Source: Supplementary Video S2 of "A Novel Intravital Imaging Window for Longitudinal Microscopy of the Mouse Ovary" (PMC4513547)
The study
The authors build a titanium window that holds the exteriorised mouse ovary, bursa removed, against a coverslip, so the organ can be imaged repeatedly by two-photon microscopy in anaesthetised mice.

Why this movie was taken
It is part of the basic description of ovarian tissue, filmed by its endogenous autofluorescence. Magenta is NADH autofluorescence (cell cytoplasm and mitochondria) in the paper's figures. The available text does not define the green and white signal here; the paper also records collagen second harmonic and flavin autofluorescence, so its source is unsure. Strain (probably C57 mice, used for ovarian structure), age and whether this was taken through the window are not stated for this movie. Single panel. Movies were made from successive z-stacks, deconvolved, bleach-corrected and shown as shaded maximum intensity projections. The printed clock runs from 0:00:00 to 1:19:10 (read as h:mm:ss), about 4 min per distinct frame by our estimate. Scale bar 50 µm.

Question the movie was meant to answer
What, if anything, changes in the cells and tissue of the ovary over this period, and where?

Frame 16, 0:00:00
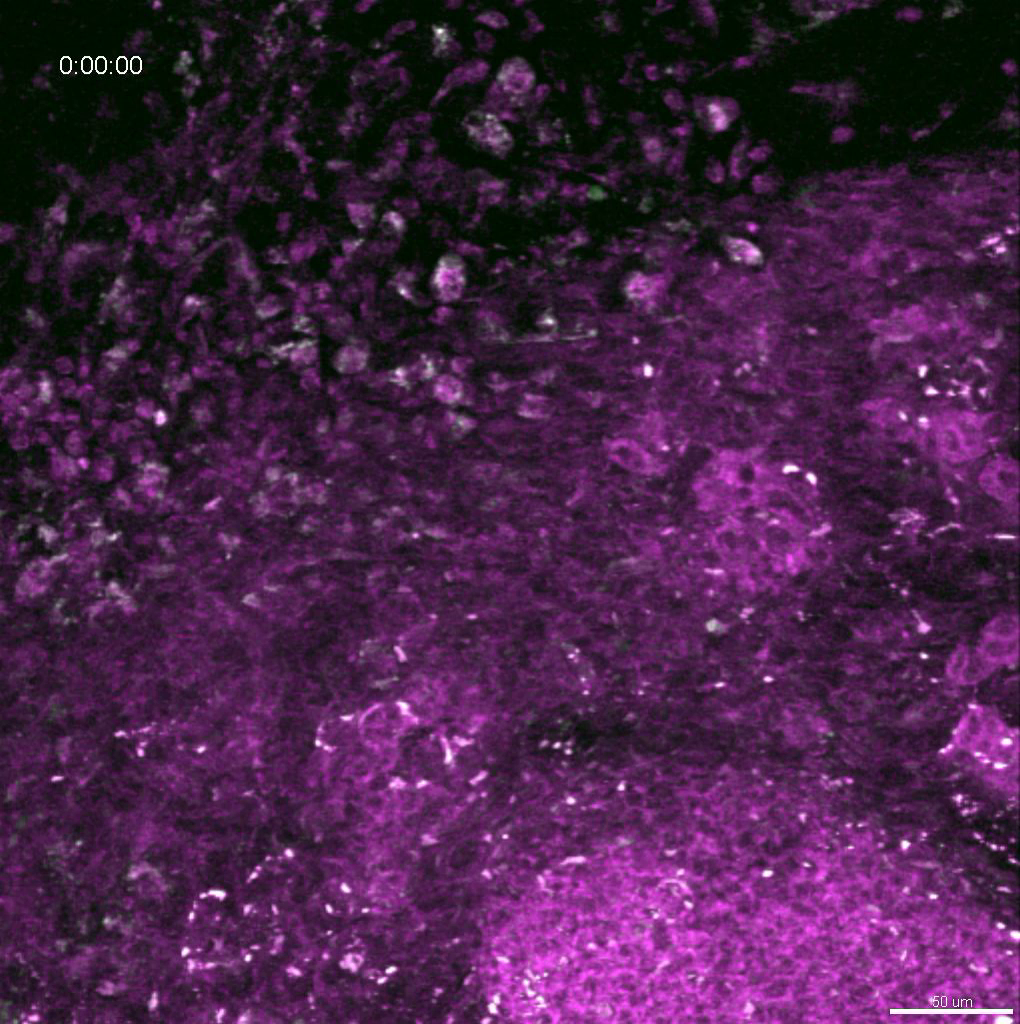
The mouse ovary houses oocytes in follicles, each wrapped in granulosa cells and set in a stroma of fibroblasts, steroid-making cells, vessels and resident immune cells. Follicle growth takes days to weeks, so roughly 80 minutes should barely alter follicle architecture, whereas motile cells could travel far. The movie therefore asks which parts of the living tissue are mobile and which stay in place.

NADH autofluorescence reports cytoplasm and mitochondria, leaving nuclei dark. The strongest compartment is a dense mass of small cells with dark nuclei, probably the granulosa wall of a large follicle, although a corpus luteum is possible. In the nearby stroma, ring-like cells about 15–20 µm across, with pale centres, are probably oocytes of small follicles. A larger cluster with several dark nuclei could be a growing follicle or interstitial gland cells. Intense granules scattered between them may be lipofuscin or other storage material, perhaps in macrophages.

Beyond the compact stroma, the tissue gives way to loosely spaced, rounded or elongated cells. Some are granular and also carry the second, undefined signal, which might be flavin; they are probably leukocytes, but shed or loose connective-tissue cells remain possible. The compact tissue looks intact; one frame cannot show whether any cell is migrating.

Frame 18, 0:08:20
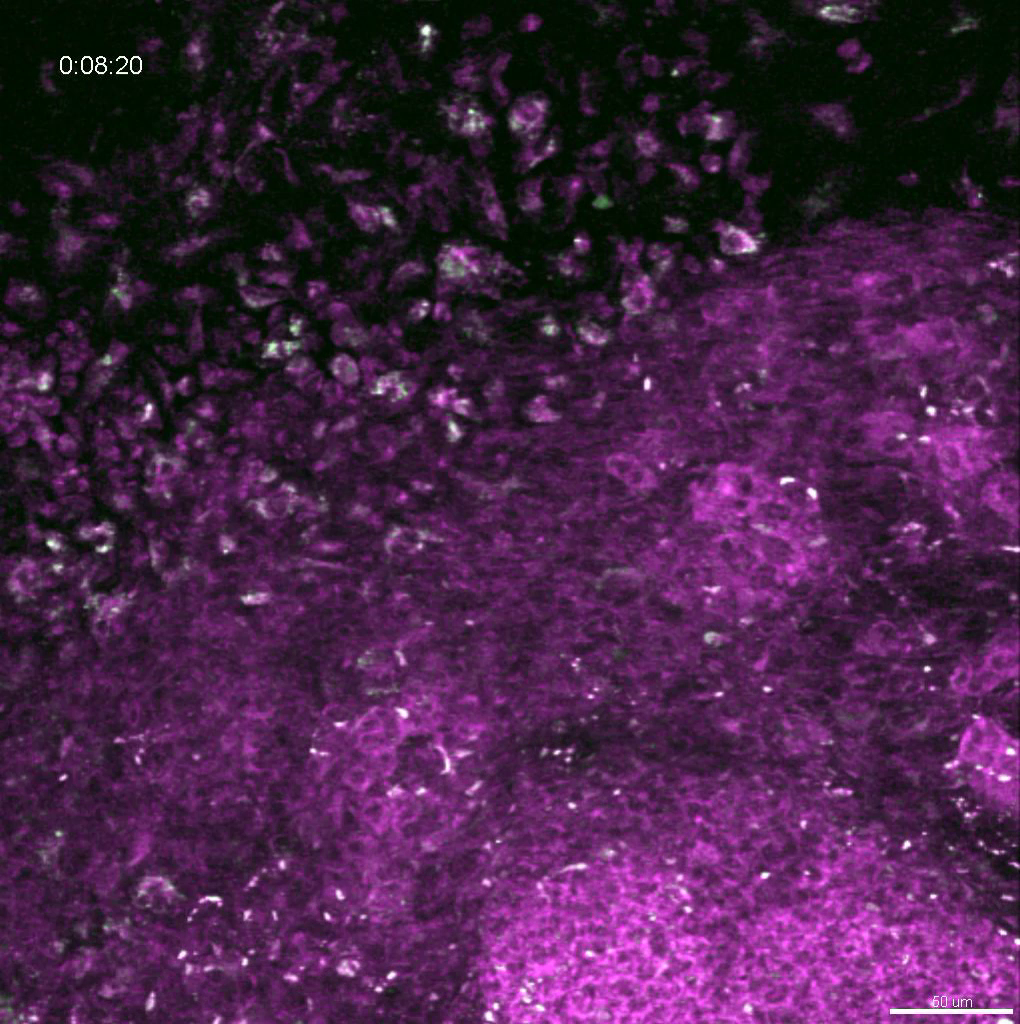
The loose cells outside the compact stroma are motile, while the follicles and stroma hold their arrangement. Two large granular neighbours moved steadily in different directions, one about 15 µm toward the stroma and the other a shorter way from it, so tissue drift alone cannot explain both. At roughly 2 µm/min, the faster one fits macrophage-like crawling, probably actin-driven. Another granular cell nearby went from rounded to irregular and spread. This favours leukocytes over shed cells, though a marker would be needed to prove it. A few close neighbours barely moved, so the population is mixed.

In the stroma, the bright granules, ring-like cells and nucleated cluster shifted together by only about 5 µm, as expected of anchored tissue. The stromal edge retreated further, by about 25 µm in places, exposing more loose cells. The tissue has probably tilted or shifted in depth, bringing a slightly different layer into the projection, rather than stroma being lost or many cells being recruited.

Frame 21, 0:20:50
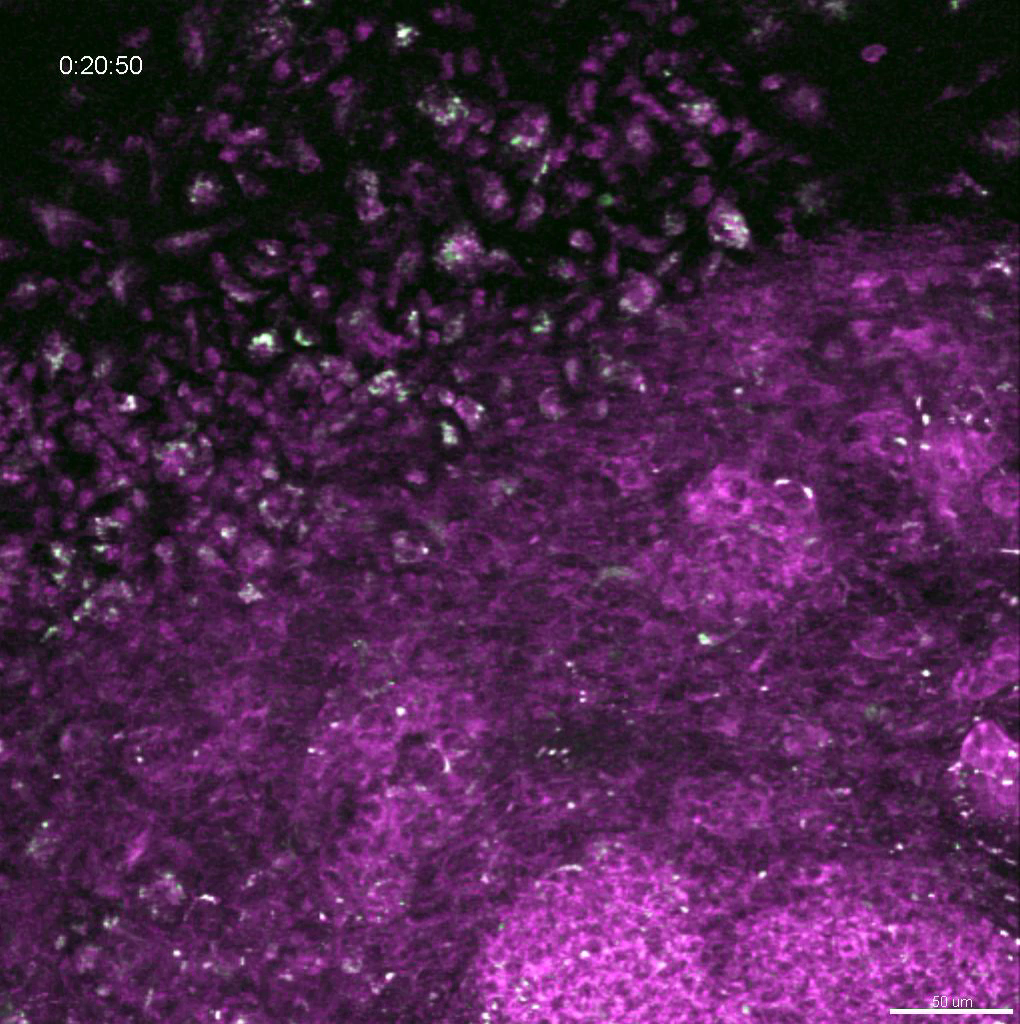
The loose cells split into two behaviours over these 12 minutes: most reshape in place, while a few make steady headway. Two touching granular cells edged apart, one moving about 10 µm toward the stroma and the other about as far outward, each a little under 1 µm/min, which continues the courses they took earlier. Other cells mainly probe. A large granular cell farthest out rounded up around its dark nucleus and then lengthened almost in place. Another, flattened against the stromal edge, became taller, and a third drew in its extension. Slow crawling beside independent, reversible shape changes fits actin-driven leukocytes, probably macrophages surveying their surroundings.

Anchored stromal granules stay within a few micrometres, yet the stromal edge keeps receding on one flank, revealing closely packed small cells, and many deep granules fade. This supports a shift in depth over tissue loss. The same shift probably explains why the dense granulosa-like mass now resolves into two lobes with a darker seam: they may be two neighbouring follicles, or a lobed corpus luteum, rather than the single follicle wall suggested earlier.

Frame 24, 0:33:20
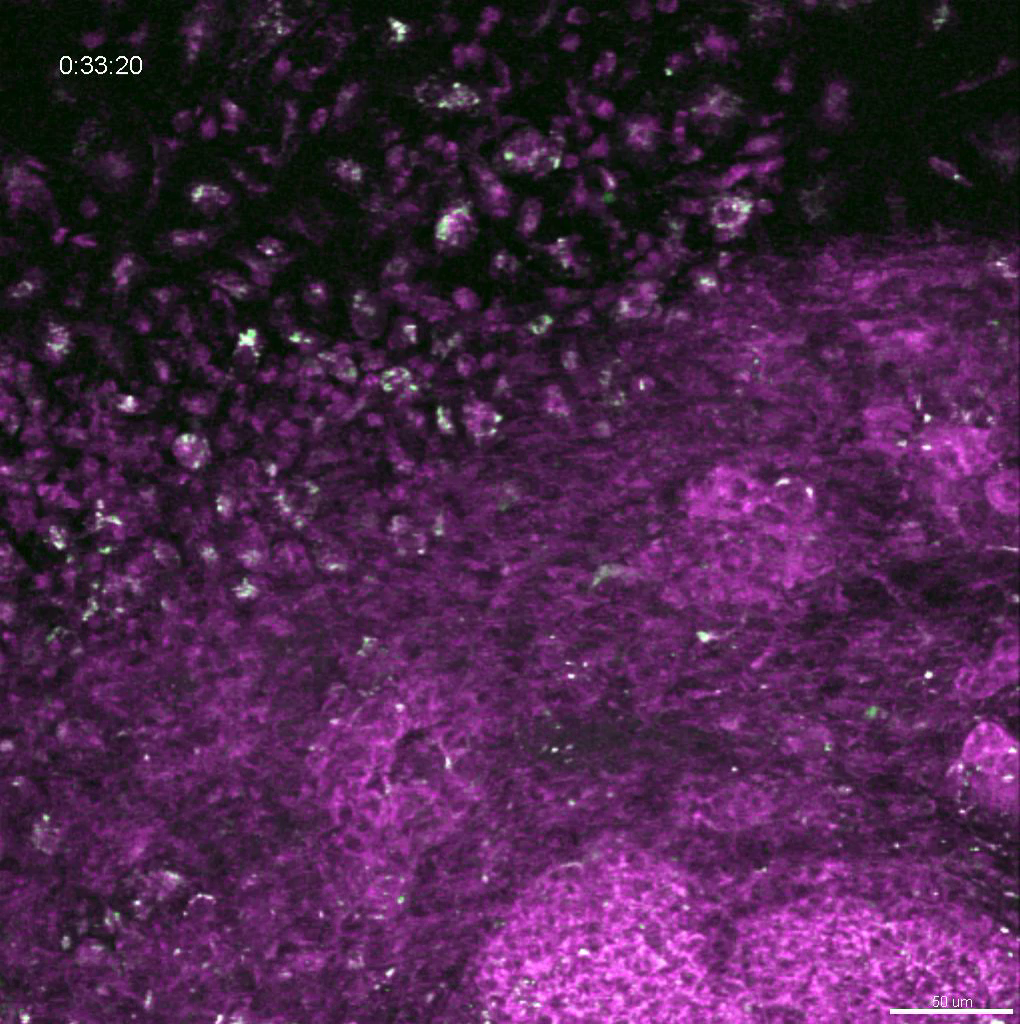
The loose granular cells keep crawling slowly and reshaping independently, while follicles and stroma stay anchored. Two large neighbours took opposite courses, both under 1 µm/min: one moved about 7 µm toward the stroma, the other about 11 µm away. Shared tissue drift cannot produce that. A spread cell gradually rounded into a compact body about 15 µm across, while a cell farther out flattened and lengthened almost in place. This probably reflects actomyosin contraction in one and protrusion in the other, fitting macrophage-like surveillance without a common chemotactic target.

The second signal's bright granules travel with these cells and rearrange inside them, in places ringing a dark nucleus. That argues for intracellular material, perhaps lipofuscin or flavin-rich organelles, rather than collagen fibres there.

The stroma's brightest granules moved no more than a few micrometres, and the two granulosa-like lobes remain. Its edge recedes only slightly, so little new tissue comes into view in this interval. No follicle growth or rupture is visible.

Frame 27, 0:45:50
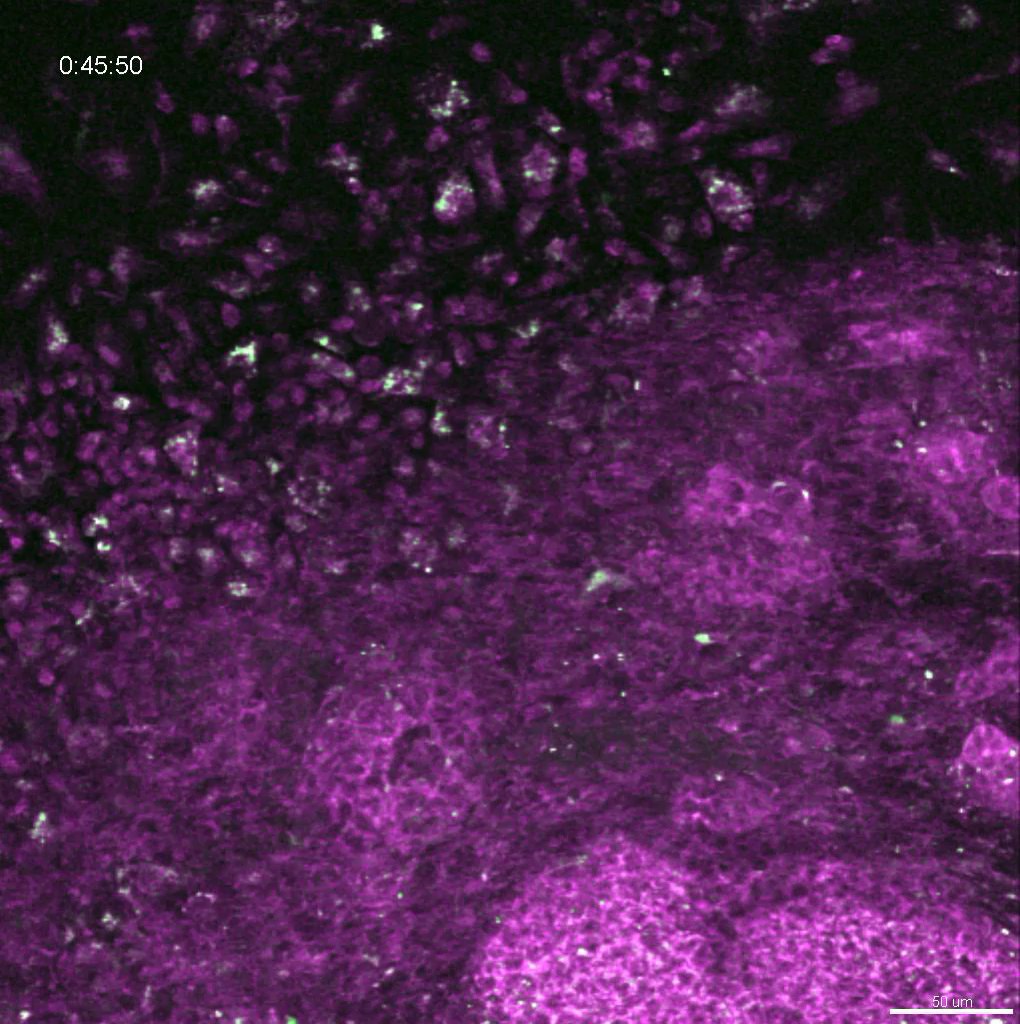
The loose granular cells keep crawling and switching shape independently, while follicles and stroma stay in place. One large cell moved steadily away from the stroma, about 10 µm at just under 1 µm/min. A nearby spread cell drew in from roughly 25 to 15 µm across as it shifted slightly the other way. A third, initially rounded around its dark nucleus, lengthened obliquely, and a round cell near the stromal edge became angular. With rounding and spreading under way side by side, local actomyosin control in each cell is more likely than a shared cue, as expected of surveying macrophages, though still unproven.

Stromal granules barely move and the two granulosa-like lobes persist. A second nucleated cluster, deeper in the stroma and close to the lobed mass, now shows a rounder outline about 65 µm across, with a dark crescent curving round an oval body near its centre. It could be a growing follicle, the oval being its oocyte, or a group of gland cells. More packed small cells emerge at the receding flank. Growth cannot be this fast, so a depth shift is the likelier reason that both become clearer.

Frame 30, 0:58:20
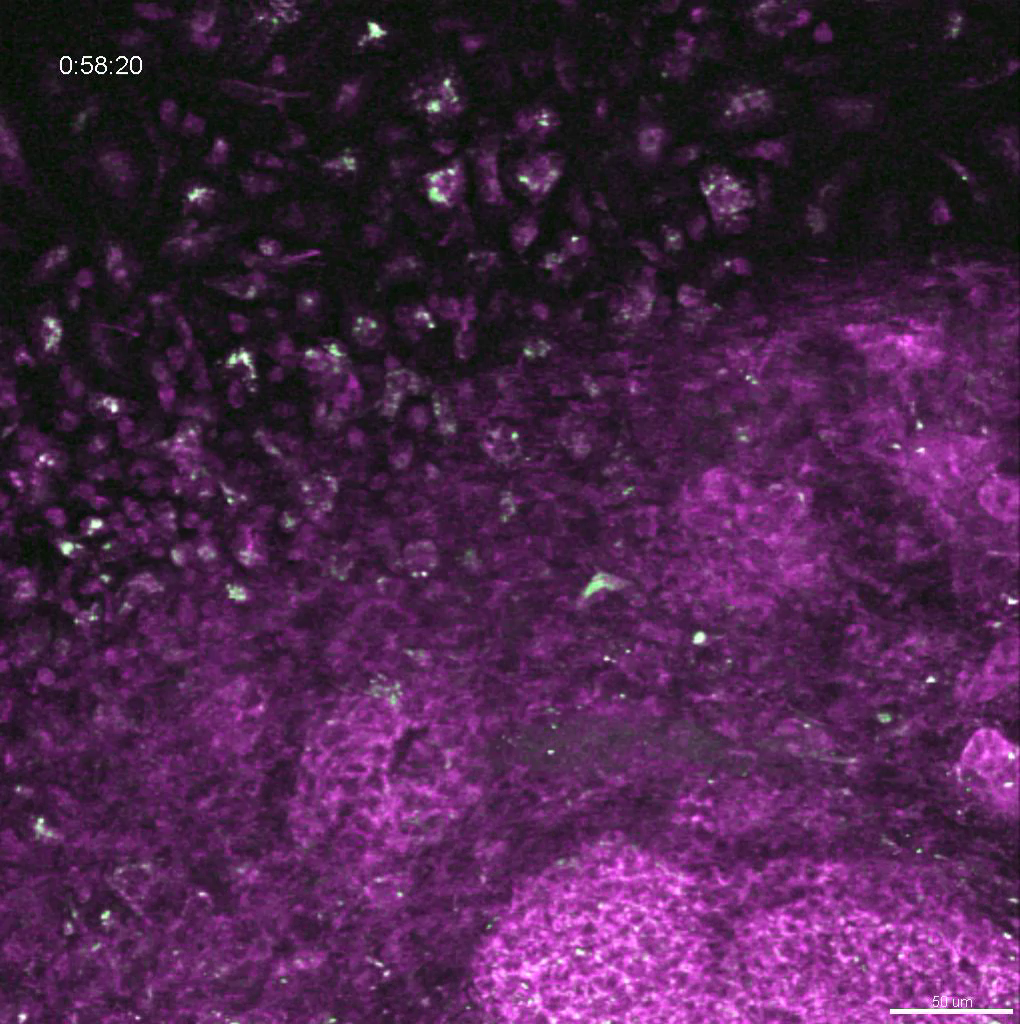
The loose zone thins out: over these 12 minutes the small NADH-bearing cells between the large granular ones fall by roughly a third in its middle part, while the large cells remain. They may have crawled away or passed out of the projected depth; single small cells change too much between frames to follow.

The large cells continue to rework their shapes almost in place. A strongly autofluorescent cell near the receding stromal flank spread branched arms, rearranged them into a Y, then bent into an arch with a beaded tail, while its centre moved only a few micrometres. Such cycling suits actin-driven sampling by a macrophage-like cell, although dimmer NADH-bearing cytoplasm fills the bend, so granules shifting inside a rounder cell could look similar. Two large neighbours farther out shifted about 4–6 µm in opposite directions, one now angular, so there is still no sign of a shared cue.

The stromal landmarks and both granulosa-like lobes hold their positions. The stromal edge recedes by roughly another 5–10 µm, baring rounded granular cells, which fits continuing depth shift. Beyond the second cluster, a patch that had been darker in NADH than the stroma now carries diffuse second signal and has caught up in NADH; it could be a vessel or a group of cells coming into view. No follicle growth or rupture is visible.

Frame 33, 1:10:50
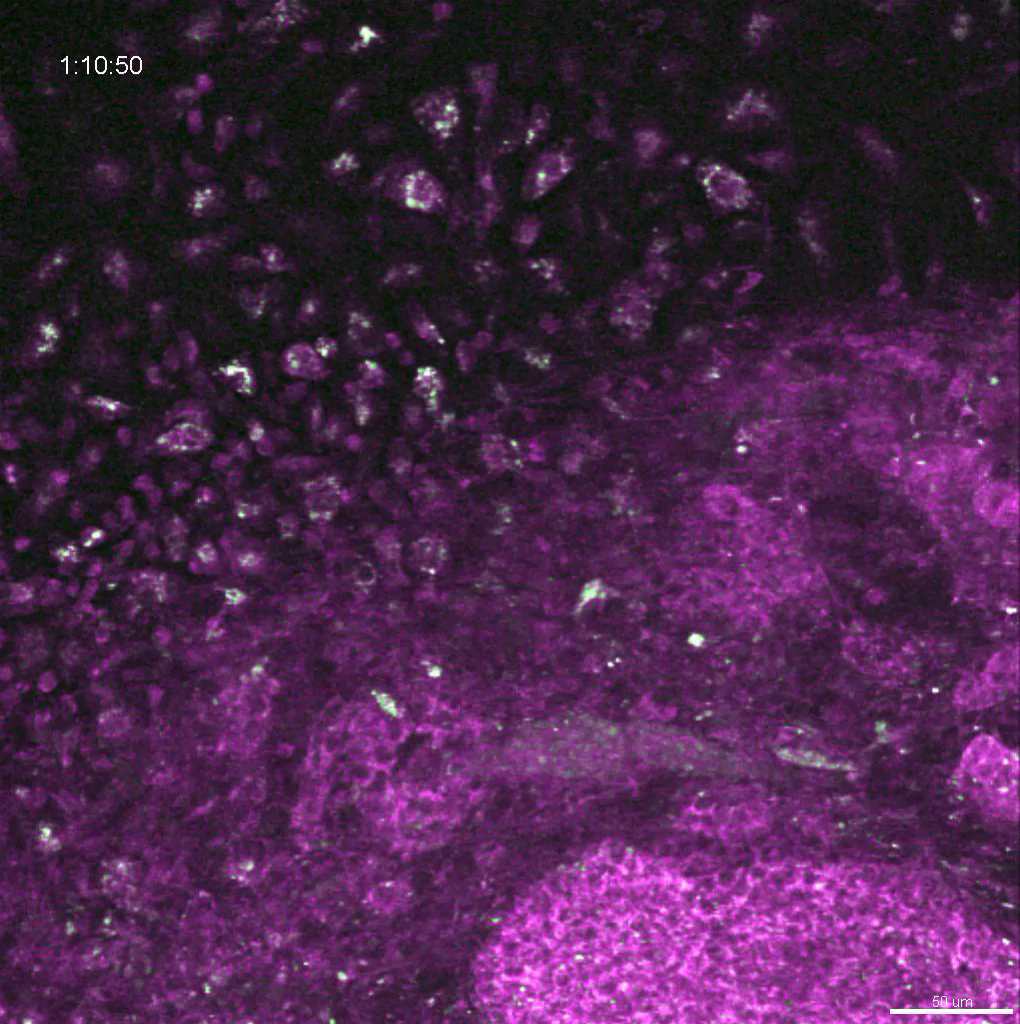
The loose granular cells keep remodelling singly. One of the two large neighbours moved about 10 µm away from the other, under 1 µm/min, while the other lengthened obliquely almost in place. The branched cell near the stromal flank spread its arms again, then held a bent shape without moving off. A blurred, irregular cell closer to the stroma gathered into an oval about 20 µm long, with granules around its rim. These slow, uncoordinated changes still suit macrophage-like sampling.

The stroma holds still until the last four minutes, when it slips about 3 µm near its edge and the edge draws back by about 8 µm or more, so the organ is beginning to move. New structure also comes into view. The patch of second signal is now a band roughly 110 µm long ending near a spindle-shaped granular cell. It exceeds the surrounding stroma in NADH as well and is turning finely granular. A vessel with a perivascular cell is possible, though no flow is visible, and granule-bearing cells would look similar. An NADH-poor area opens elsewhere in the stroma.

The seam between the granulosa-like lobes has nearly faded, so they may be one lobed body. Its cells repeat about every 9 µm, which fits granulosa cells better than luteal cells, generally larger; a corpus luteum remains possible.

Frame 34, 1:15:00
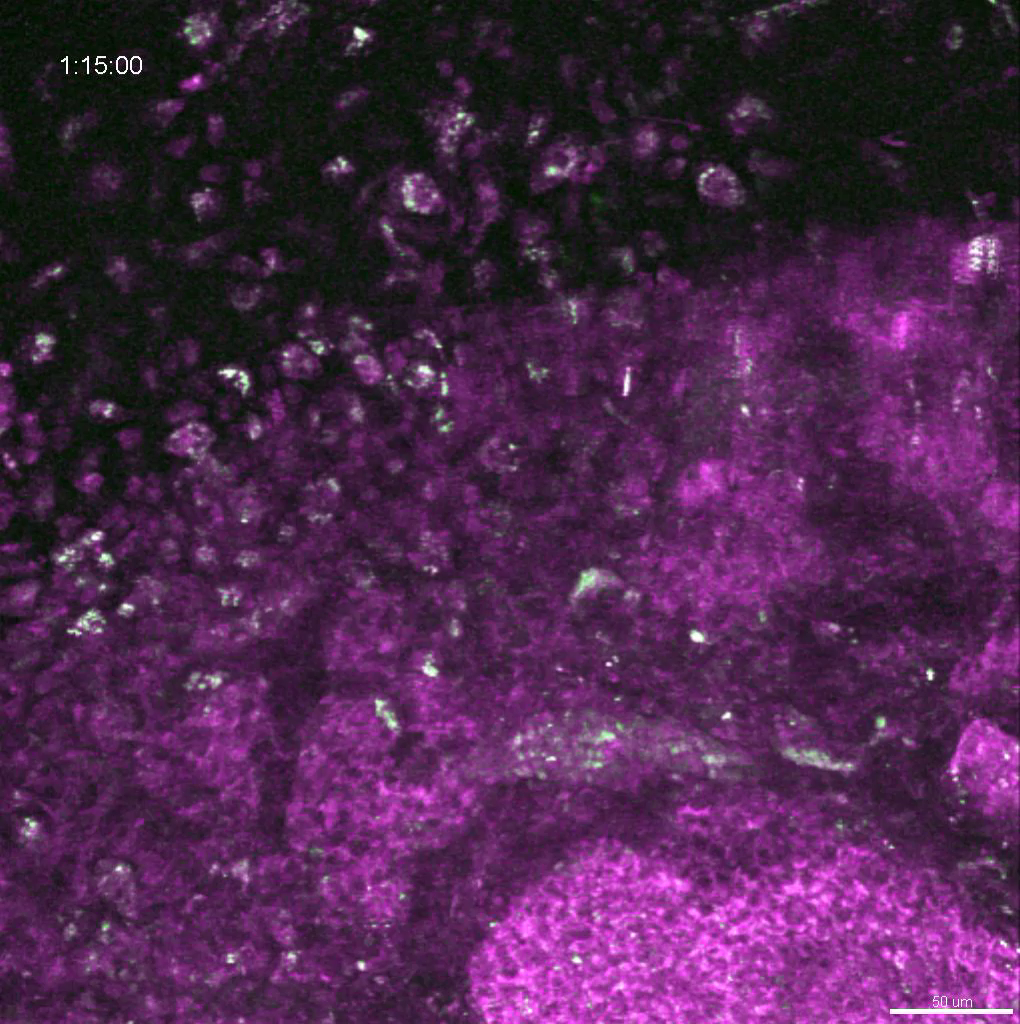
The ovary itself has moved: the compact stroma now reaches about 30 µm farther into the loose-cell zone on one flank, reversing much of its earlier retreat in a single four-minute step. Cells cannot fill that area so quickly, and granules near that edge are drawn out or repeated like combs, a sign of motion during the scan. Breathing, gut movement or a change in anaesthetic depth probably shifted the organ. The nucleated cluster nearer the edge moved about 8 µm and the small follicle-like body about 5 µm, but the lobed mass only about 1 µm, so the tissue probably tilted or deformed. This strengthens the view that the receding edge was displacement, not tissue loss.

The loose cells as a group shifted only about 1 µm. They are therefore not tightly tied to the stromal edge and probably occupy a separate, softer layer. Within it, an angular granular cell that had been nearly still moved about 6 µm and became irregular while its large neighbours moved less, which suggests crawling, although motion makes its shape less trustworthy.

The band of second signal now contains distinct bright granules, and the dark slit in the second cluster is hidden. A new depth would explain both.

